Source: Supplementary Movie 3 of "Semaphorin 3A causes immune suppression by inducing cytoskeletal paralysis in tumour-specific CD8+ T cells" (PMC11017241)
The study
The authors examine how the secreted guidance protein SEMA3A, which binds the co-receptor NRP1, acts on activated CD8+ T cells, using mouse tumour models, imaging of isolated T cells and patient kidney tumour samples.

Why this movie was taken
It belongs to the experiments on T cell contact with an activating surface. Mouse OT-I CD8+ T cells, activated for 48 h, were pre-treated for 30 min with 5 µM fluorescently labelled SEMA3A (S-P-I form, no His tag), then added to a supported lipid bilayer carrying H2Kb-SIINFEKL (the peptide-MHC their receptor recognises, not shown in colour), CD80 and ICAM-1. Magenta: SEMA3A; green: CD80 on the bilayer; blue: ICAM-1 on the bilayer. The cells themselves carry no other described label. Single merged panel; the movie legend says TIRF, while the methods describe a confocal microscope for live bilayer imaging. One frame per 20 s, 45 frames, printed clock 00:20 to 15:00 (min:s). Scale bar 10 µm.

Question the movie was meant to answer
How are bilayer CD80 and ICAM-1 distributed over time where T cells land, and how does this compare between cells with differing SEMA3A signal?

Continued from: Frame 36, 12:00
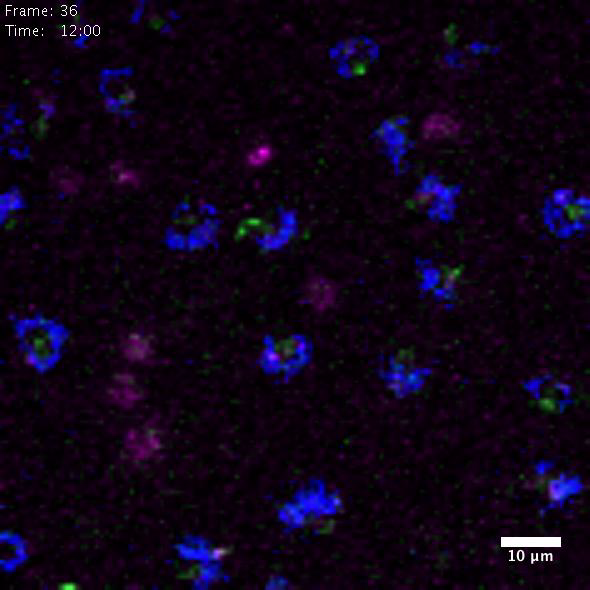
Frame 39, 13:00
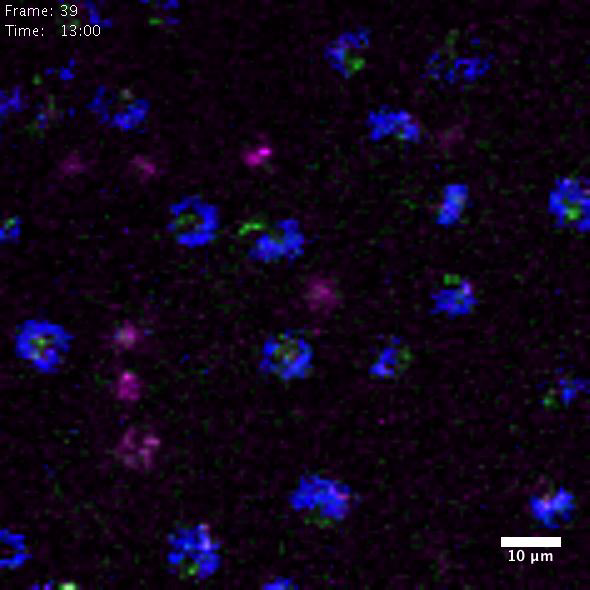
The adhered T cells keep rebuilding their integrin zone around fixed CD80, without stretching further. In the most polarised cell, ICAM-1 curls towards a ring at 12:40, then broadens beneath the CD80 arc by 13:00; the two stay 5–6 µm apart, so the earlier lengthening has stalled. Right of centre, one cell swings ICAM-1 about 80° anticlockwise, from beside its CD80 to below it, and gathers the CD80 into a compact spot, while the cell beneath rotates the opposite way. The compact contact near the upper right circles on clockwise. CD28–CD80 probably stays anchored while actin-driven adhesion turns over. The cell above the pair travels about 2 µm further with ICAM-1 leading. The left-central and central cells close their rings around faint CD80, whereas the top cell reopens with CD80 at the mouth.

SEMA3A fades in the lower-right contact while ICAM-1 remains, so its overlap there is intermittent. Among ringless SEMA3A patches, one in the left column brightens and the one below it resolves into specks by 13:00, probably through closer contact or SEMA3A–NRP1 clustering; another, at upper right, fades. The small bright upper one holds its place, so something other than ICAM-1 adhesion may tether it. None gathers ICAM-1, so closeness still does not bring firm adhesion.

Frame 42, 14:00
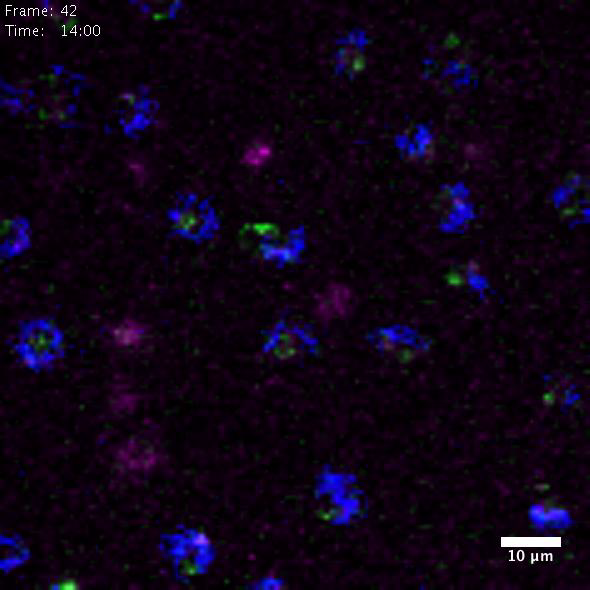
The adhered T cells keep relocating their integrin zone while CD80 stays almost fixed, so the two ligand-bound regions behave as separately anchored parts of one synapse. Right of centre, one cell swings ICAM-1 about a quarter turn, from below its compact CD80 spot to beside it by 13:40, then shrinks it by 14:00. The cell beneath turns the opposite way, spreading ICAM-1 into an arc above its CD80. The large lower contact and the compact one near the upper right continue clockwise, by about a quarter and a third of a turn, and the central ring opens into an arch over its CD80. Local actin-driven adhesion turnover is probably responsible. In the most polarised cell, ICAM-1 reopens into a crescent and advances about 1.5 µm as the CD80 arc brightens, reaches about 8 µm long at 13:40 and follows by a similar distance. The pair stays 5–6 µm apart, so the trailing CD80 is being pulled along under tension. All signals dip at 13:20, which is imaging.

Ringless SEMA3A patches still gather no ICAM-1. The left-column specks become diffuse and the patch above them fades, favouring fluctuating closeness over stable SEMA3A–NRP1 clustering.

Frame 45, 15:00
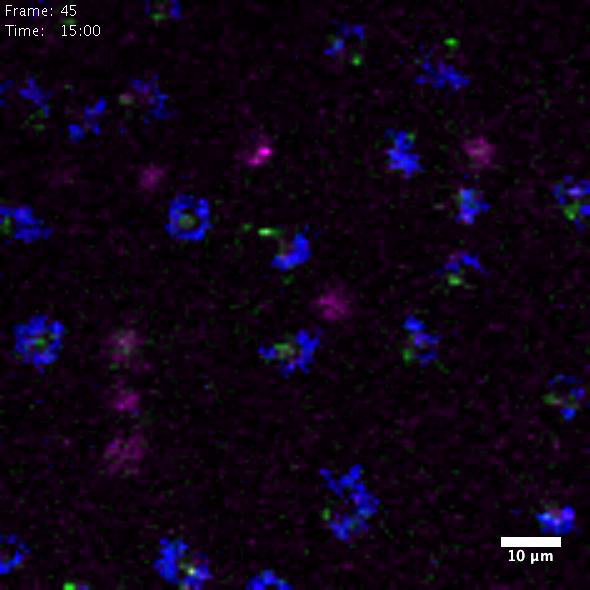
The adhered T cells end the movie still rebuilding their synapses, with adhesion turning over faster than captured CD80 moves. Right of centre, one cell swings ICAM-1 from beside its CD80 to above it, while the cell beneath swings it the opposite way; each has by now circled about twice since 04:40. The central cell carries its ICAM-1 from above its CD80 to below and beside it, opening the other side. In the most polarised cell, the CD80 arc splits by 14:20 into a short streak and a small outer spot that stays in place and fades, while ICAM-1 gathers into a compact arc and moves on. Tension between the moving front and trailing CD28–CD80 probably divides the assembly, leaving part of it behind. The left-central synapse instead closes tightly around CD80.

Three ringless SEMA3A patches brighten, one at upper right already by 14:20, yet none gathers ICAM-1. SEMA3A persists in the lower-right contact, so across the movie its link to poor adhesion is strong but not absolute; a hovering cell still cannot be told from one with impaired adhesion.

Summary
T cells use LFA-1 to grip bilayer ICAM-1 and CD28 to capture CD80, and unlabelled actin flow probably sorts the two. At 00:20 the ligands are scattered. ICAM-1 patches appear by 00:40, spread by 01:20 and mostly clear into 8–10 µm rings by 02:20, as later arrivals repeat the sequence. From 04:00 several rings open into crescents. CD80 lags: diffuse patches occupy cleared centres or gaps by 04:40, and one compact cluster forms by 05:20. Thereafter contacts follow three courses. In at least six, the ICAM-rich side circles the contact in a persistent direction, one turn per 3–7 min, around slower CD80; the compact contact near the upper right circles too and does not crawl. Two cells travel slowly, ICAM-1 leading and CD80 trailing. Others, such as the left-edge cell, keep closed rings. ICAM-1 becomes thinner and patchier, through adhesion loss, focus or bleaching, with several field-wide dips. Meanwhile about six SEMA3A patches, probably cells, persist and shift without ICAM-1 rings.

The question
The movie answers this partly. Most contacts with little SEMA3A build ICAM-1 rings (04:00), then polarise or centre CD80 (07:20, 10:40, 15:00). The ringless SEMA3A patches carry almost no ICAM-1, under a tenth of a typical contact; one or two give diffuse CD80-channel signal, without clusters. This supports poorer synapse formation in SEMA3A-rich cells. The link is not absolute: the bottom-left and lower-right contacts combine SEMA3A with ICAM-1 and some CD80. It is also a correlation. In the study's interference-reflection movies, SEMA3A-treated cells make fewer, smaller tight contacts than IgG controls (about 4 against 14 at 10 min), but many control cells hover too and cell numbers differ, so hovering alone is not specific. Poorly activated or dying cells cannot be excluded here, and tight contacts might exclude SEMA3A–NRP1.

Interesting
First, ICAM-1 circulates. Three contacts turn clockwise and three anticlockwise from about 04:00 onward, neighbours in opposite senses, while CD80 barely moves. A rotating actin wave at the edge is my guess; whole-cell rotation is an alternative. I am confident of the motion, not the cause. In the study's LifeAct movie, F-actin edges keep shifting until SEMA3A is added and then nearly stop, so SEMA3A might halt such circulation. Imaging LifeAct with ICAM-1 while adding SEMA3A, Arp2/3 inhibitor or blebbistatin would test it.

Second, at 15:00 small bright CD80 spots lie beyond the ICAM-1 of several contacts, and one travelling cell's CD80 arc splits from 14:20, its outer spot staying put. The cells may be leaving CD28–CD80 behind; T cells crawling on bilayers shed trails of receptor-rich microvesicles (PMC5775504). Trailing membrane still attached would look similar. Confidence is low to moderate. Membrane and CD28 labels, then washing cells off, would distinguish these.

Third, identically treated cells differ greatly in SEMA3A signal. NRP1 levels may vary with activation state, or dying cells may bind the probe non-specifically. The variation is clear at the surface; its cause is uncertain. NRP1 and viability staining, NRP1-deficient cells and full-depth imaging would test it.

